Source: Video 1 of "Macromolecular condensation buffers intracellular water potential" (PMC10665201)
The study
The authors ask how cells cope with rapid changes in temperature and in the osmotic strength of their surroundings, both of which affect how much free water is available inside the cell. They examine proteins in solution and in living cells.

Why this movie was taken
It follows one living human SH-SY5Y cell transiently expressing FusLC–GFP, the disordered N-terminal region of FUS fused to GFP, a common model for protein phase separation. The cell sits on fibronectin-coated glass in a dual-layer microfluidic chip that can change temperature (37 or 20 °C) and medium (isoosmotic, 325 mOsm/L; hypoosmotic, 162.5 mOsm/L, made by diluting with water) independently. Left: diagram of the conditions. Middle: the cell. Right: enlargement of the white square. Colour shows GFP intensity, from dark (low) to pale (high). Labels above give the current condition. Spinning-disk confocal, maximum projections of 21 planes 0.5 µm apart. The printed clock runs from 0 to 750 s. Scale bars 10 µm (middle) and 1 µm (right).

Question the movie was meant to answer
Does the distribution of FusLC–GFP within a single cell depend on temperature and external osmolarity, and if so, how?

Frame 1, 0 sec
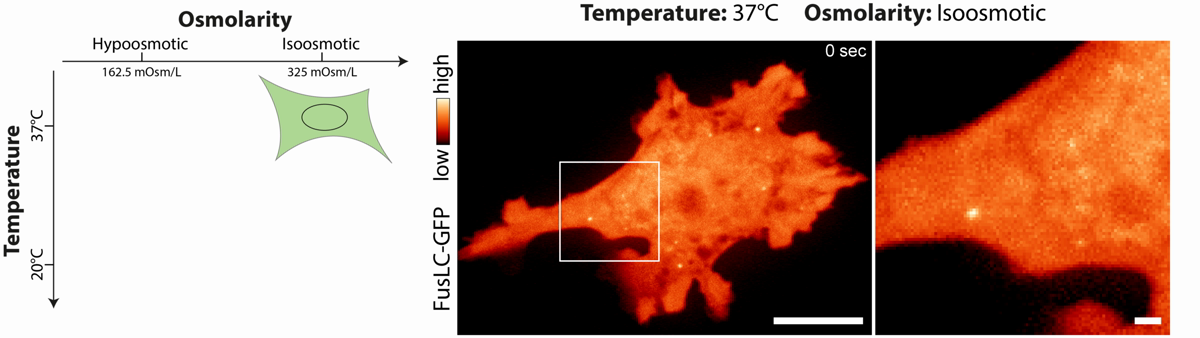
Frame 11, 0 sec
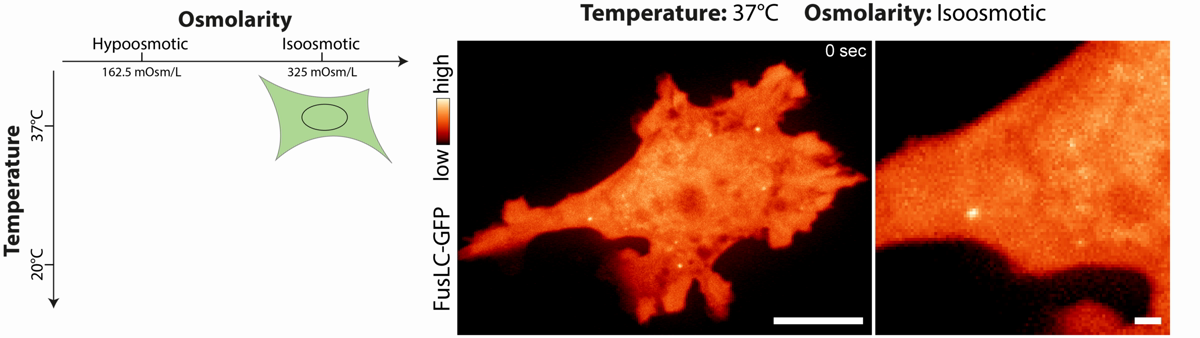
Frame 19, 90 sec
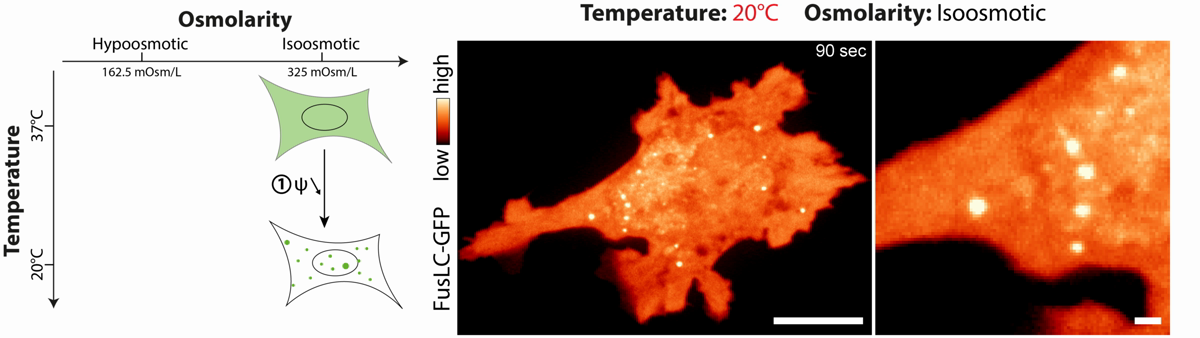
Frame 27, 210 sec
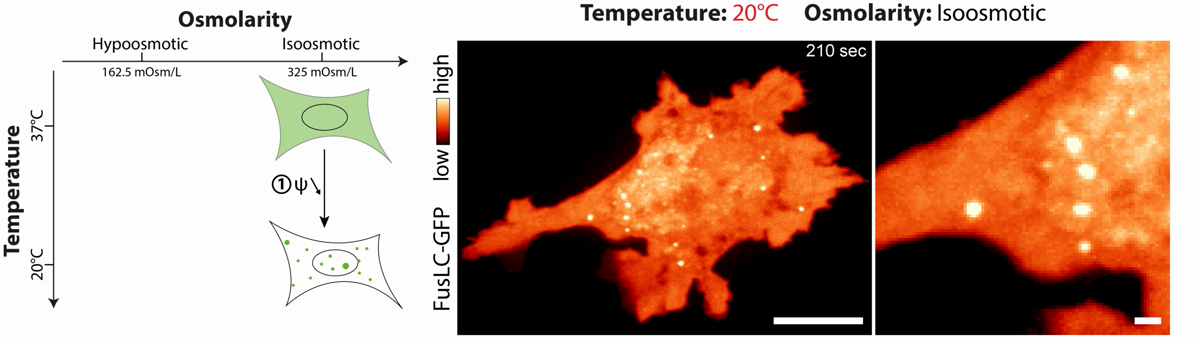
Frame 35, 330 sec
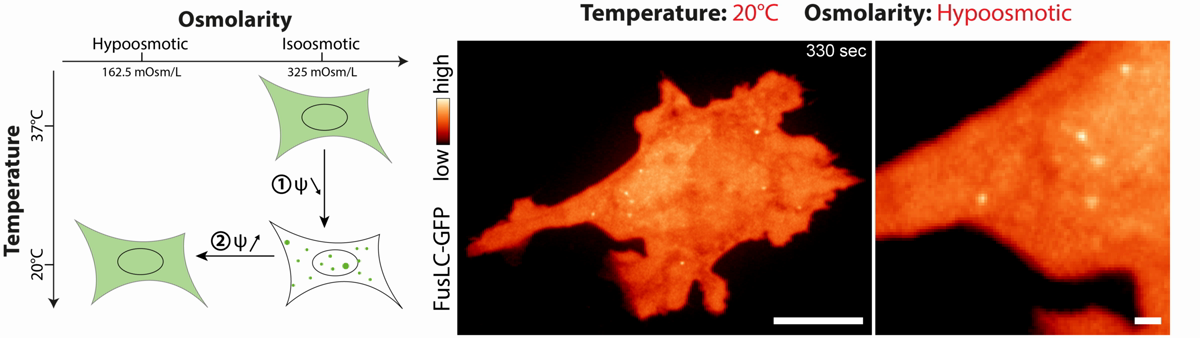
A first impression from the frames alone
Row condensates return to the same arrangement after vanishing completely. Frames: three row puncta and one farther into the body are faint at 0 s, bright in the cold, undetectable at 450-540 s, then return from 570-600 s with nearly the same relative spacing (roughly 1-1.5 µm apart in the row), and fade to specks on warming. Homogeneous nucleation would not be expected to recreate this arrangement. Inference: a structure insensitive to osmolarity (ER, cytoskeleton, RNA-protein seed, adhesion) or a cluster below resolution marks the sites. The linear arrangement suggests a fibre or organelle border.

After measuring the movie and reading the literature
Four droplets return where faint traces had remained
In one cold cell swollen with dilute medium, four bright protein droplets seemed to vanish and later came back in the same pattern, but weak spots could still be measured at those four places in between, and most other bright droplets were not found back at their old places.

What cannot be tested comes first. There is one cell and one cycle (Fig. 3e, n=1), one GFP channel, and a compressed, colour-mapped movie with clipped bright cores. No marker, cytoskeletal treatment, raw data or second cycle is available, so no mechanism is shown.

Within those limits the pattern is real. Four FusLC-GFP puncta, three in a short row and one above, brighten in the cold, fade in dilute medium and return when normal osmolarity is restored. All 4 of 4 come back within 0.04-0.23 µm of their 240 s positions without registration. Across the cell 5 of 17 bright spots return, against 0.23 expected by chance, but four of the five belong to the row region; elsewhere only 1 of 13 does. The row was chosen because it recurred, and other regions were not locally registered, so neither figure should be generalised.

'Vanishing completely' is not supported. I interpolated each site's path from 420 to 570 s and measured the four frames between. Mean row contrast was 0.021-0.027, while 396 nearby placements never exceeded 0.009. The upper spot also stays above its surroundings. This meets the first reader's refutation criterion, with reservations. Free-search tests were borderline or null. At 450 and 480 s the unmoved 420 s positions score as well as the moving path, so a compression echo is not excluded there; the path wins clearly only at 540 s, when brightness is already beginning to rise. Only one non-returning site served as a control, and its surroundings are noisy. Clipping makes about 15% of cold contrast an upper bound for the residue.

The likeliest explanation is incomplete dissolution: assemblies already faint before cooling shrink below easy visibility and regrow. The persistence is measured; that the remnant seeds regrowth is inferred. It could be FusLC itself or another granule that FusLC enters. A scaffold such as ER or a fibre remains possible, but four spots do not define one.

The source paper prints this cell in Fig. 3e, where the recurring row can be seen; passages read discuss reversibility, not position, and its quantification is regional granulosity. The nearest work opened is seeding of thermosensitive photobodies at preferred nuclear sites (PMC11058242; PMC13392045), and ER attachment of osmotic condensates (PMC12262303). What is left as new is small: four sites in one cell returning after a fade that was probably not complete. It is mainly a caution about calling condensates fully dissolved from display-scaled images.

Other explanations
1. A separate osmolarity-insensitive scaffold or host body (ER, cytoskeleton, RNP granule, adhesion) marks the sites: about 20% as sole cause; compatible with a remnant if that body is the remnant. For: sites move with the cell and return. Against: no marker imaged; only 1 of 13 bright sites outside the row returned. Four spots do not establish a fibre.
2. Truly complete dissolution with the apparent residue a codec or display echo: about 8%. For: at 450-480 s the unmoved 420 s positions score as well. Against: 540 s follows the path; the 270 s positions are empty. This would not explain the return itself.
3. Chance re-nucleation: about 4%. Against: checks. For: p=0.04 when large shifts are allowed, and the row was chosen after the fact.
4. Focus change: about 3%. 21-plane maximum projections make it unlikely; not directly testable.

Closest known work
Nearest: PMC11058242 (opened): phytochrome B photobodies seeded at preferred, partly temperature-sensitive nuclear sites. Same: non-random seeding of thermosensitive condensates. Differs: plant nucleus, positions compared across nuclei, no osmotic cycle of one cell. PMC13392045 (opened): same system, seeding-site efficacy.
PMC12262303 (opened, preprint): hyperosmotic DCP1A condensates attached to ER. Differs: no return-to-site test in passages read.
PMC10665201 (opened, source): recurrence visible in Fig. 3e, not discussed in passages read.
PMC7921423 (opened): ASK3 condensates reverse on return to isoosmotic medium; no second round in passages read.
PMC10427612 (opened): NELF clusters dissolve fully or partly after stress removal.
PMC7948973, PMC11018775 (opened): nothing on recurrent sites in passages read.
PMC8811844 (abstract opening only): thermal history of FUS LC condensates in vitro.
LEFT AS NEW: site-by-site return of four FusLC puncta in one cell after hypoosmotic fading, with residual contrast between. Ten searches found no such report.

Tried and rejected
- First zoom crop began too low and missed D; corrected. First D track used a wrong seed; redone. First triplet script crashed; fixed.
- Free-search residual tests were borderline or null; the fixed-path tests are more sensitive but were designed afterwards.
- Random cell-wide positions gave a broader null than local offsets; both reported.
- E unusable as control beside the cell edge; F is a single, noisy control.
- General site memory rejected: outside the row 1 of 13 returned, without local registration.
- Video 2 as replicate rejected.

